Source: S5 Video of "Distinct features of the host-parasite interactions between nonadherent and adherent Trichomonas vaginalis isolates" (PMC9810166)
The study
The authors compare two isolates of this human urogenital parasite, T1 (classed as nonadherent) and TH17 (classed as adherent), with and without human vaginal epithelial cells, using binding assays, electron microscopy and live imaging.

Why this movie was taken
It records untreated TH17 trophozoites alone on a glass slide, without host cells; a companion movie shows T1. Single panel: grey is transmitted light (DIC), showing cell shape; blue is overlaid. The caption does not name the blue dye; elsewhere the paper labels trophozoites for live imaging with Hoechst 33342, a DNA stain, so it is probably that. The paper describes the trophozoite as having four anterior flagella, one recurrent flagellum and a microtubular axostyle; none is labelled in the frames. The printed clock runs from 0 to 5 min; the frame interval of this file is unsure. Scale bar 10 µm. The "EaseUS Video Editor" mark is from software.

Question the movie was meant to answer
How do TH17 trophozoites move and behave on a glass surface when no host cells are present?

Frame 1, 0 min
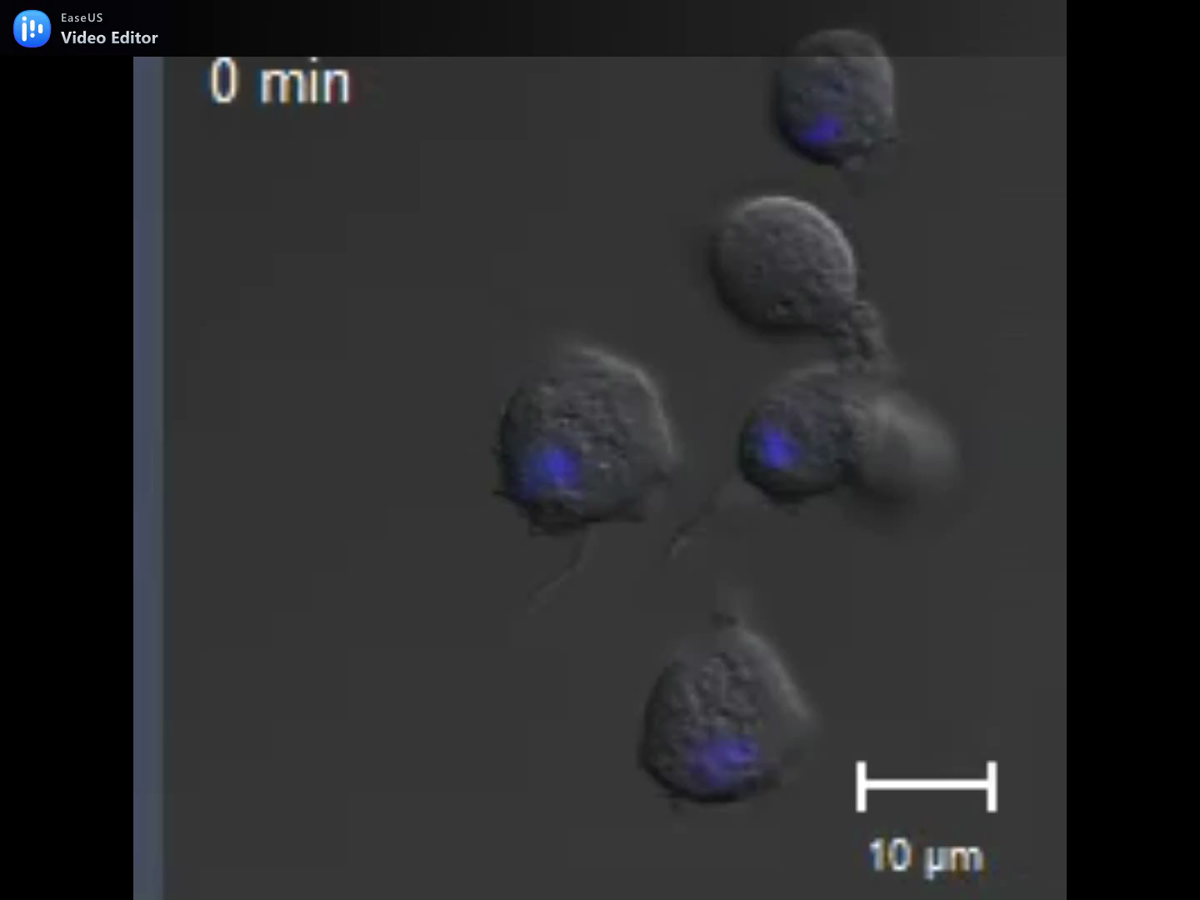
*Trichomonas vaginalis* trophozoites are single-celled parasites that swim by beating four anterior flagella and a recurrent flagellum attached along an undulating membrane, while the microtubular axostyle stiffens the cell from front to back. The single nucleus normally lies near the anterior flagellar bases. In other work, TH17 flattens into an amoeboid form through actin remodelling within about 10 min of touching glass, then crawls toward host cells (PMC10434240). This movie asks how much of that behaviour TH17 shows with no host cells present.

At the start, the parasites are mostly rounded to broad, roughly 9–13 µm across, and none is the slender pear shape of a free swimmer. The largest has an irregular margin with short projections near its nucleus and a thin sheet-like edge on the opposite side, suggesting it is partly spread on the glass. Four cells have an off-centre patch of dye, probably nuclear DNA, which hints at their anterior ends. Fine threads near two of these cells are probably flagella. Granular cytoplasm likely includes hydrogenosomes and vacuoles.

One smooth, round cell shows no dye signal and trails a granular stalk toward its neighbour; it could be damaged, poorly stained or have its nucleus out of focus. The blurred body beside that neighbour lies at another height. Movement cannot yet be judged.

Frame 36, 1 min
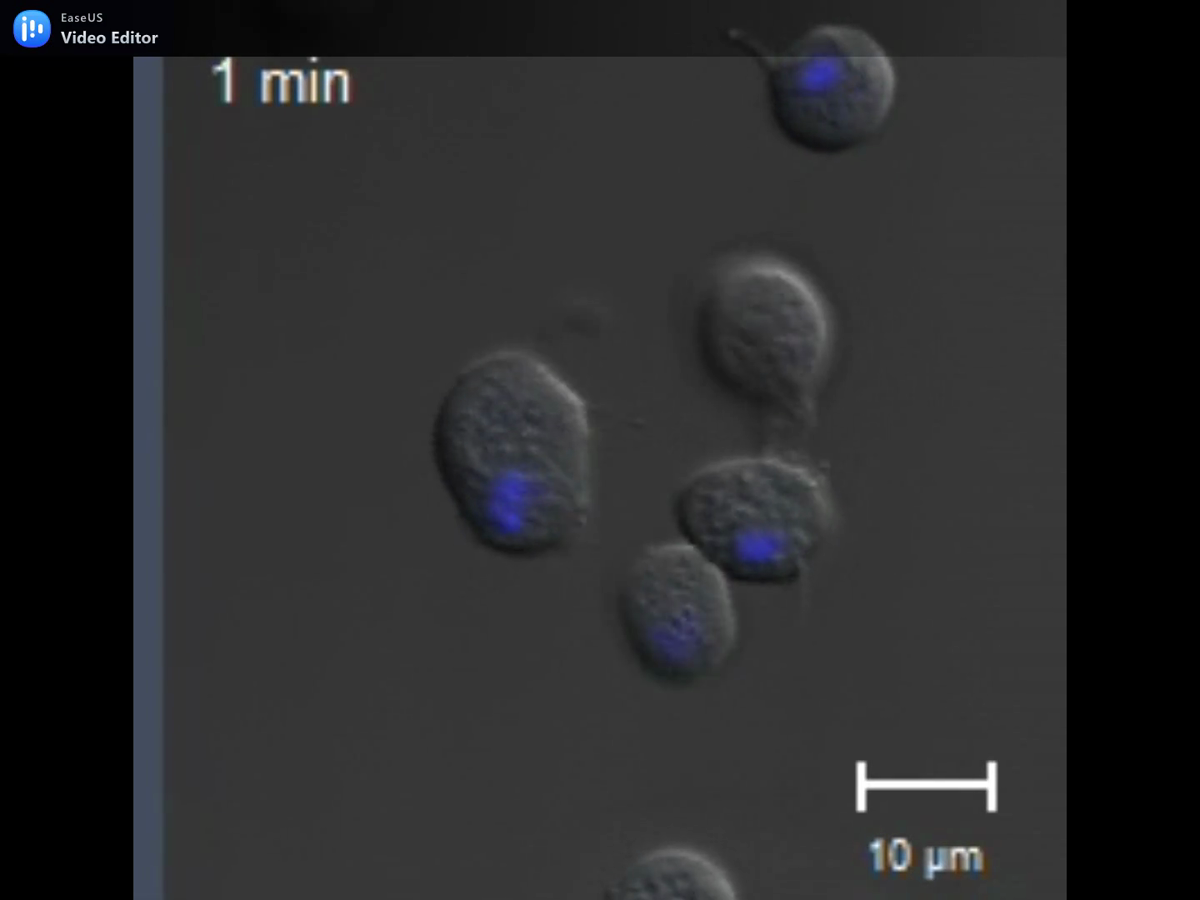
TH17 cells are moving on bare glass in two ways. Some creep with the nucleus-bearing, probably anterior, end leading. The lowest cell slides about 15 µm in roughly 40 s; its rear first carries a short stem tipped with granular material, which is gone by about mid-interval, so it may have been left on the glass. The largest cell shifts about 5 µm. Its sheet-like edge is at its rear; it stretches out, then disappears as the cell becomes a smoother oval, as expected if adhesion holds the tail until it releases. Actin turnover probably drives this creeping, though flagellar pull could contribute.

Others are loosely held and driven by flagella. The top cell turns almost in place, its nucleus and flagella repeatedly changing direction. The stalked cell bobs in and out of focus while tethered to its creeping neighbour. It briefly shows nuclear dye and flagella-like threads, so its missing signal earlier probably reflected orientation or focus, not damage.

A small cell, probably the earlier blurred body, slips between neighbours, touches both, then leaves the largest, so that contact is reversible.

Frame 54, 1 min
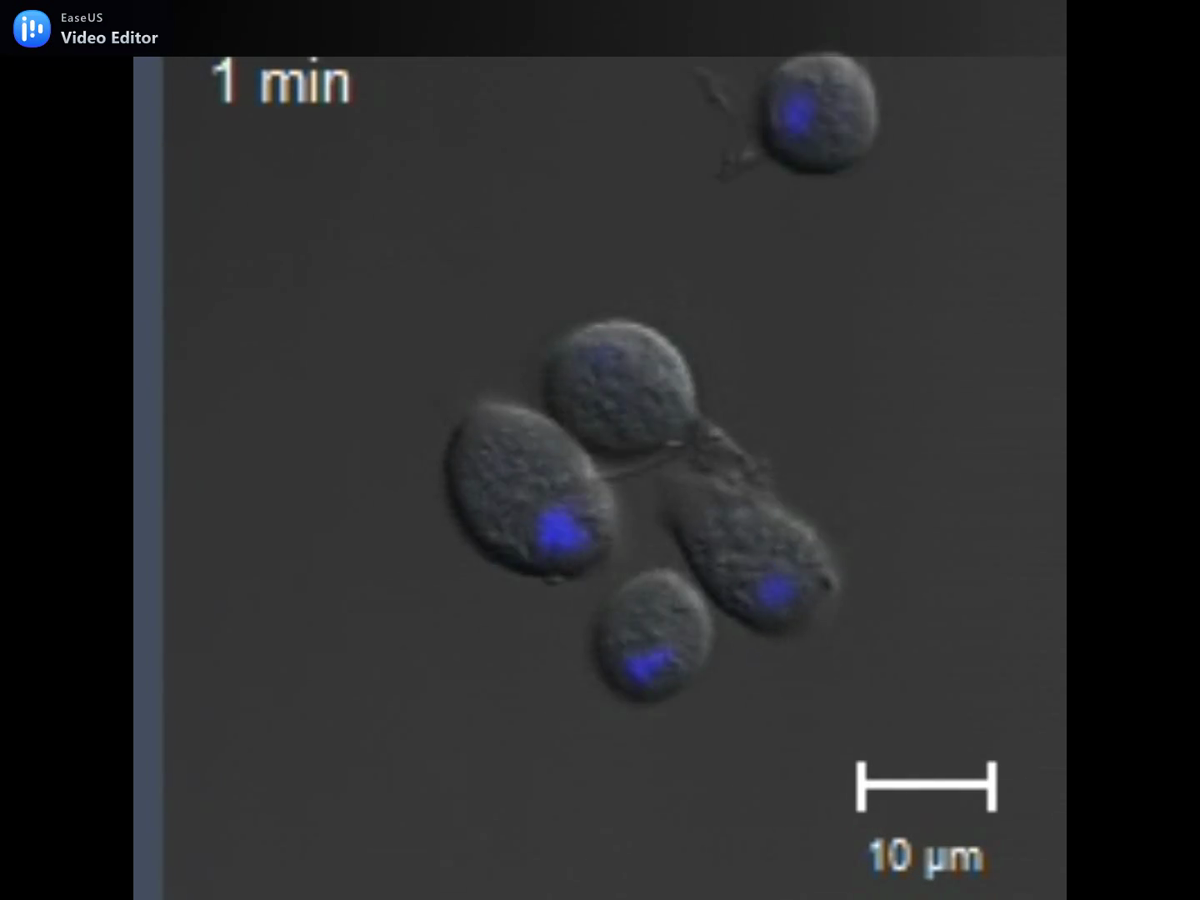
TH17 trophozoites are gathering into a loose cluster without any host cell, held by thin cell-to-cell links. The stalked cell swings about 12 µm on its tether, mostly early in the interval, until it meets the largest cell; its nucleus faces that cell at contact, then dims as the body tilts out of focus. Flagellar beating probably powers this swing while the tether limits it.

The tether frays into beaded strands, and its other owner lengthens away from it, nucleus and beating flagella leading. This supports the nuclear end being anterior and suggests that forward pull is stretching an attached rear. A fine thread now spans from the largest cell to the tether. It could be a flagellum or a membrane extension; in other work, *T. vaginalis* cells connect through cytonemes and adherent strains clump more.

The small cell tips out of focus and back, the isolated top cell keeps spinning nearly in place, and the lowest cell glides out of view.

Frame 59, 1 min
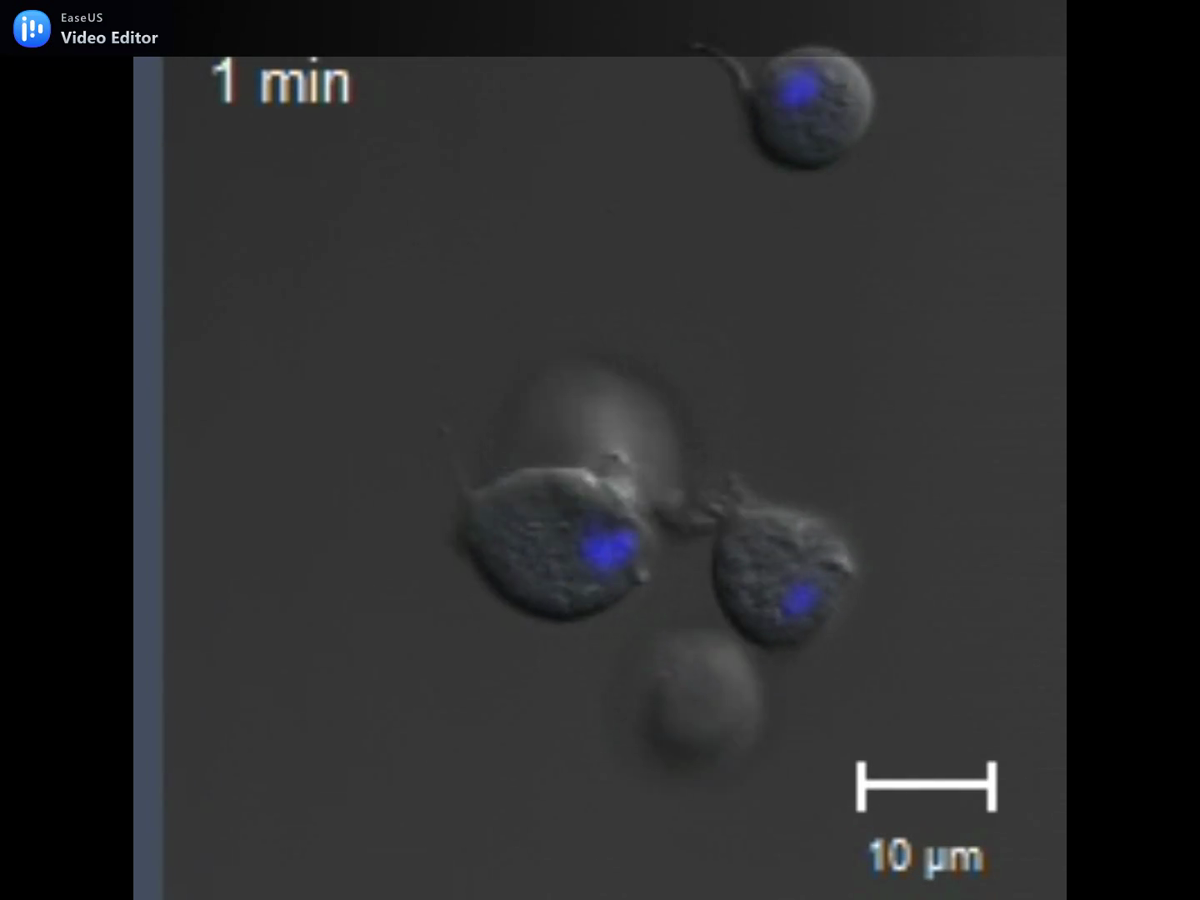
The stretched TH17 cell releases its rear and rounds up. It stays elongated for most of the interval, then abruptly shortens by roughly a third, while its nuclear end advances only about 2 µm. The rear must therefore recoil forward, probably because adhesion or tether tension gave way and cortical actin and membrane tension pulled the body in. The beaded strand bunches at this rear but still reaches toward its partner, so the link has not clearly broken.

That partner lifts out of focus beside or over the largest cell, showing how weakly it is held to the glass. The small cell also rises and shifts about 6 µm after a flagellum appears beside its nucleus, consistent with flagellar propulsion. The largest cell pivots and shifts about 5 µm while its nucleus-free end narrows to a point with a fine thread, perhaps a retraction fibre or axostyle tip.

The thread near the tether changes direction and briefly projects freely, favouring a flagellum over a fixed bridge. The top cell keeps spinning.

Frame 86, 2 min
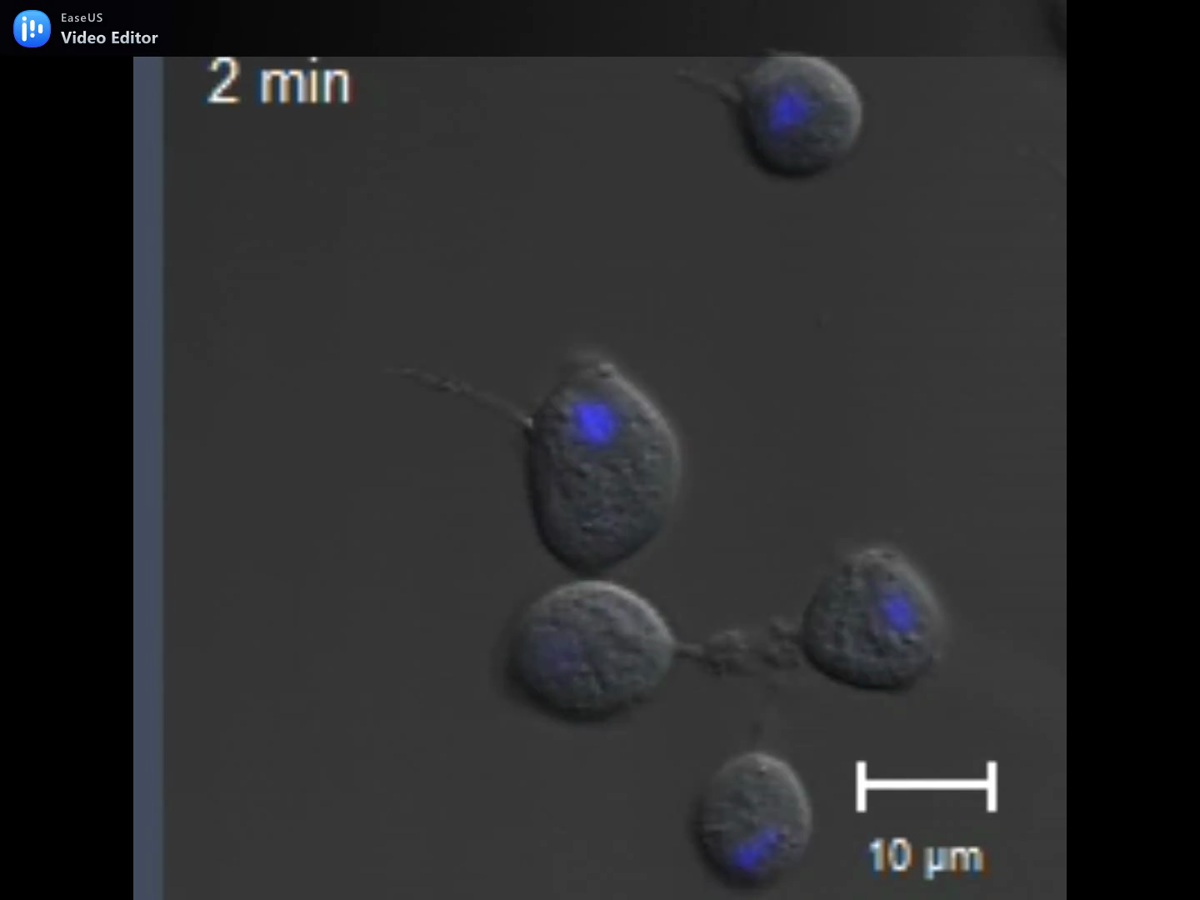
The tether between two TH17 cells holds while both of them move, so it is a real mechanical link. The tethered cell rises out of focus and reappears about 17 µm away, on the opposite side of the largest cell; I identify it mainly by its link, since another cell is also blurred midway. Its partner creeps about 8 µm outward, nucleus and flagella leading, and lengthens before rounding again. The beaded strand straightens, then spans roughly 10 µm, with a narrow stem at the tethered cell. The projecting tip of the axostyle could form that stem; stretched membrane or sticky extracellular material could form the extensible, beaded part.

The largest cell turns its nuclear end by about 90° and moves some 7 µm that way, elongating as it goes. Flagella beat beside its nucleus, probably steering, while cortical actin may drive the lengthening. Its pointed rear thread is lost during the turn, favouring a retraction fibre over an axostyle tip.

The small cell joins this linked group. It touches the creeping partner, circles most of the way round it and the strand in under 20 s, partly out of focus, then hangs from the strand by a thin thread at its nucleus-free end, its body briefly drawn to a point. Flagellar thrust against a short tether would produce such an orbit. The top cell still spins nearly in place.

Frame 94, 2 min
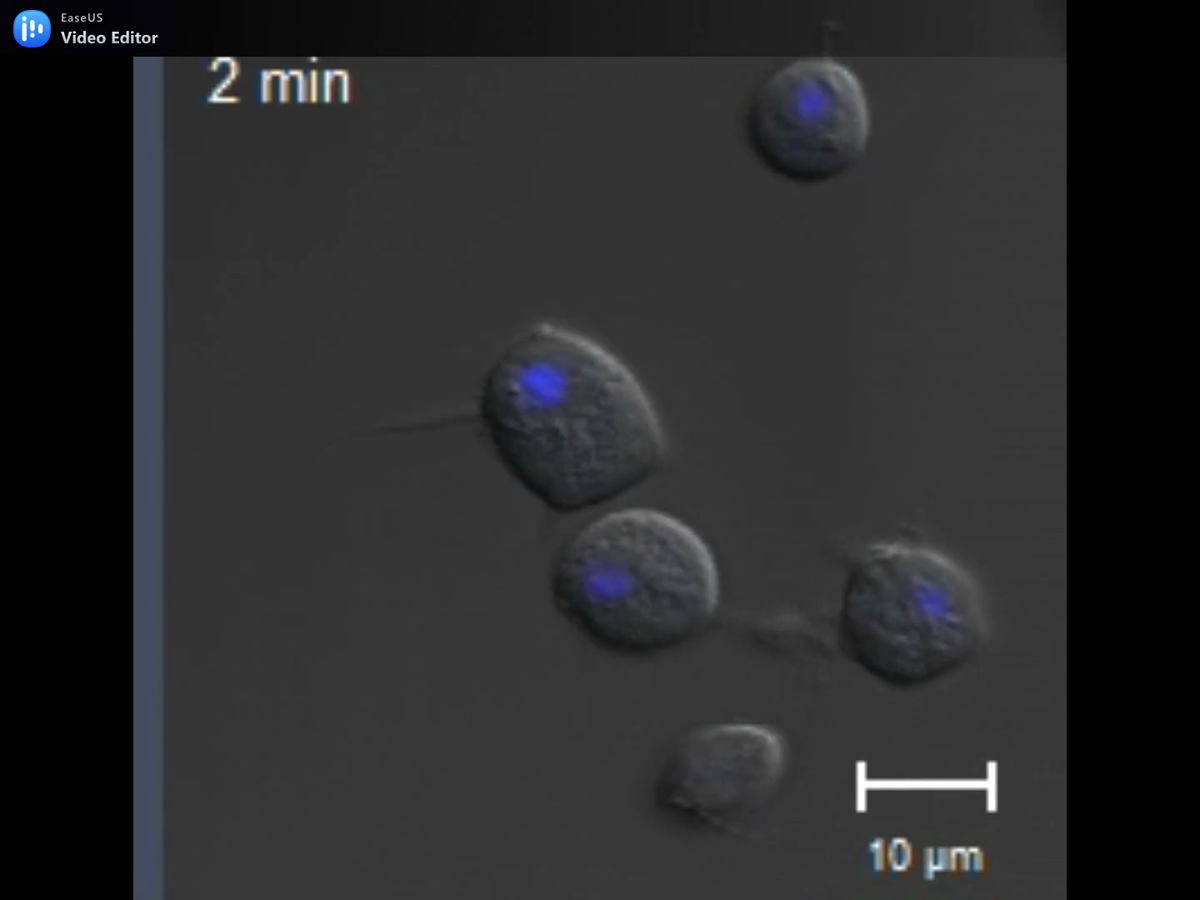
Two linked TH17 cells now move as a connected pair beside the largest cell. The tethered cell travels about 6 µm at a fairly steady pace, close behind the largest cell, while its partner shifts about 3 µm outward. The beaded link changes little in span, about 10 µm, though its stem blurs, so it is not visibly pulling them together. Both nuclei lie on the sides facing away from the link, suggesting it joins their rears. A leftover connection from incomplete division is therefore possible, alongside stretched membrane or extracellular material; division itself is not seen.

The largest cell advances about 5 µm, nuclear end first, shortening slightly as its rear becomes angular, perhaps where adhesion drags. A flagellum beside the nucleus changes angle, consistent with steering.

The small cell bobs on its thread. It is drawn up close to the strand with its edge peaked, drops back out of focus with the thread straight again, then tips over so that the thread can no longer be seen. Flagella-like threads project from its flank while this thread is present, so the thread is more likely a membrane fibre than a flagellum. Whether it stays attached through the tilt is unclear. The top cell keeps spinning nearly in place.

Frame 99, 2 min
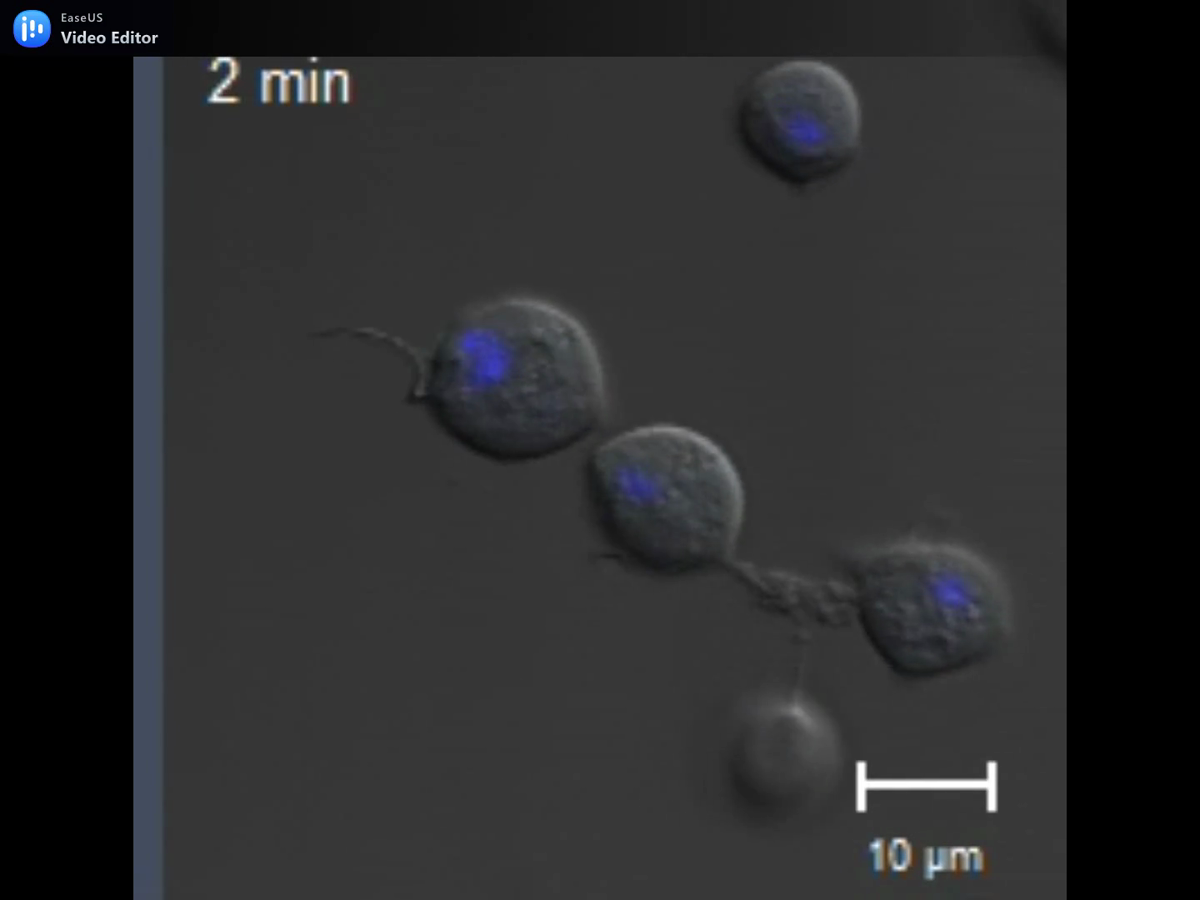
Three TH17 cells are still joined through one beaded strand. The small cell sits out of focus, about 5 µm from where it was, and its thin thread is visible again, running from a raised, tented edge to the strand, so the link most likely survived the tilt. The tenting suggests tension, whatever the thread is made of.

The tethered cell follows the largest cell by another 6–7 µm, mostly early in the interval, then tapers into the strand's stem as if the link drags on its rear. Its partner shifts only about 1–2 µm outward, and the link lengthens little, so it mainly trails and restrains the pair.

The largest cell loses its angular rear as it advances about 5 µm, probably because rear adhesion released. A flagellum at least 10 µm long reaches ahead and bends sharply at its base, consistent with beating. Its nucleus looks more lobed, perhaps from tilting; this alone does not show division. The top cell keeps spinning.

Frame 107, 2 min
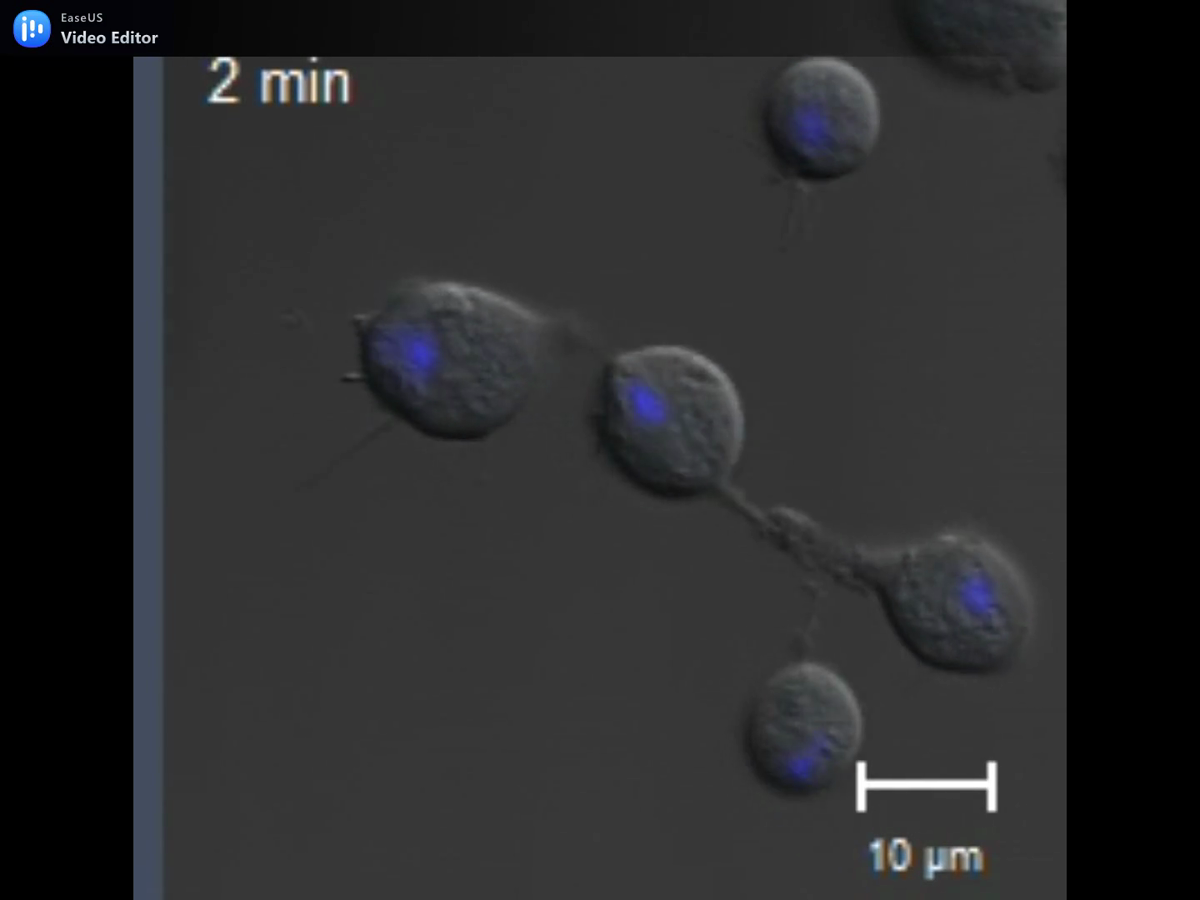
The largest TH17 cell is now linked to the tethered cell, so four trophozoites appear joined in a chain with a side branch. As the largest cell advances about 5 µm nucleus first, its rear draws out into a tapered, blurred tail reaching the tethered cell's nuclear end, across a gap of about 6 µm. The broad base suggests pulled membrane, though the tethered cell's flagella might be holding it. This may explain the earlier following, and the rear release I proposed was incomplete at best.

The tethered cell moves about 6 µm, mostly in the second half, stretching the beaded link from about 10 to 14 µm and drawing its partner's rear into a cone. The small cell first drifts outward, then shifts about 4 µm back with the strand, consistent with being towed. Its nucleus faces away from the thread, favouring a membrane fibre over an anterior flagellum.

The largest cell's nucleus looks less lobed, supporting tilt. The top cell keeps reorienting its flagella as another large cell enters nearby.

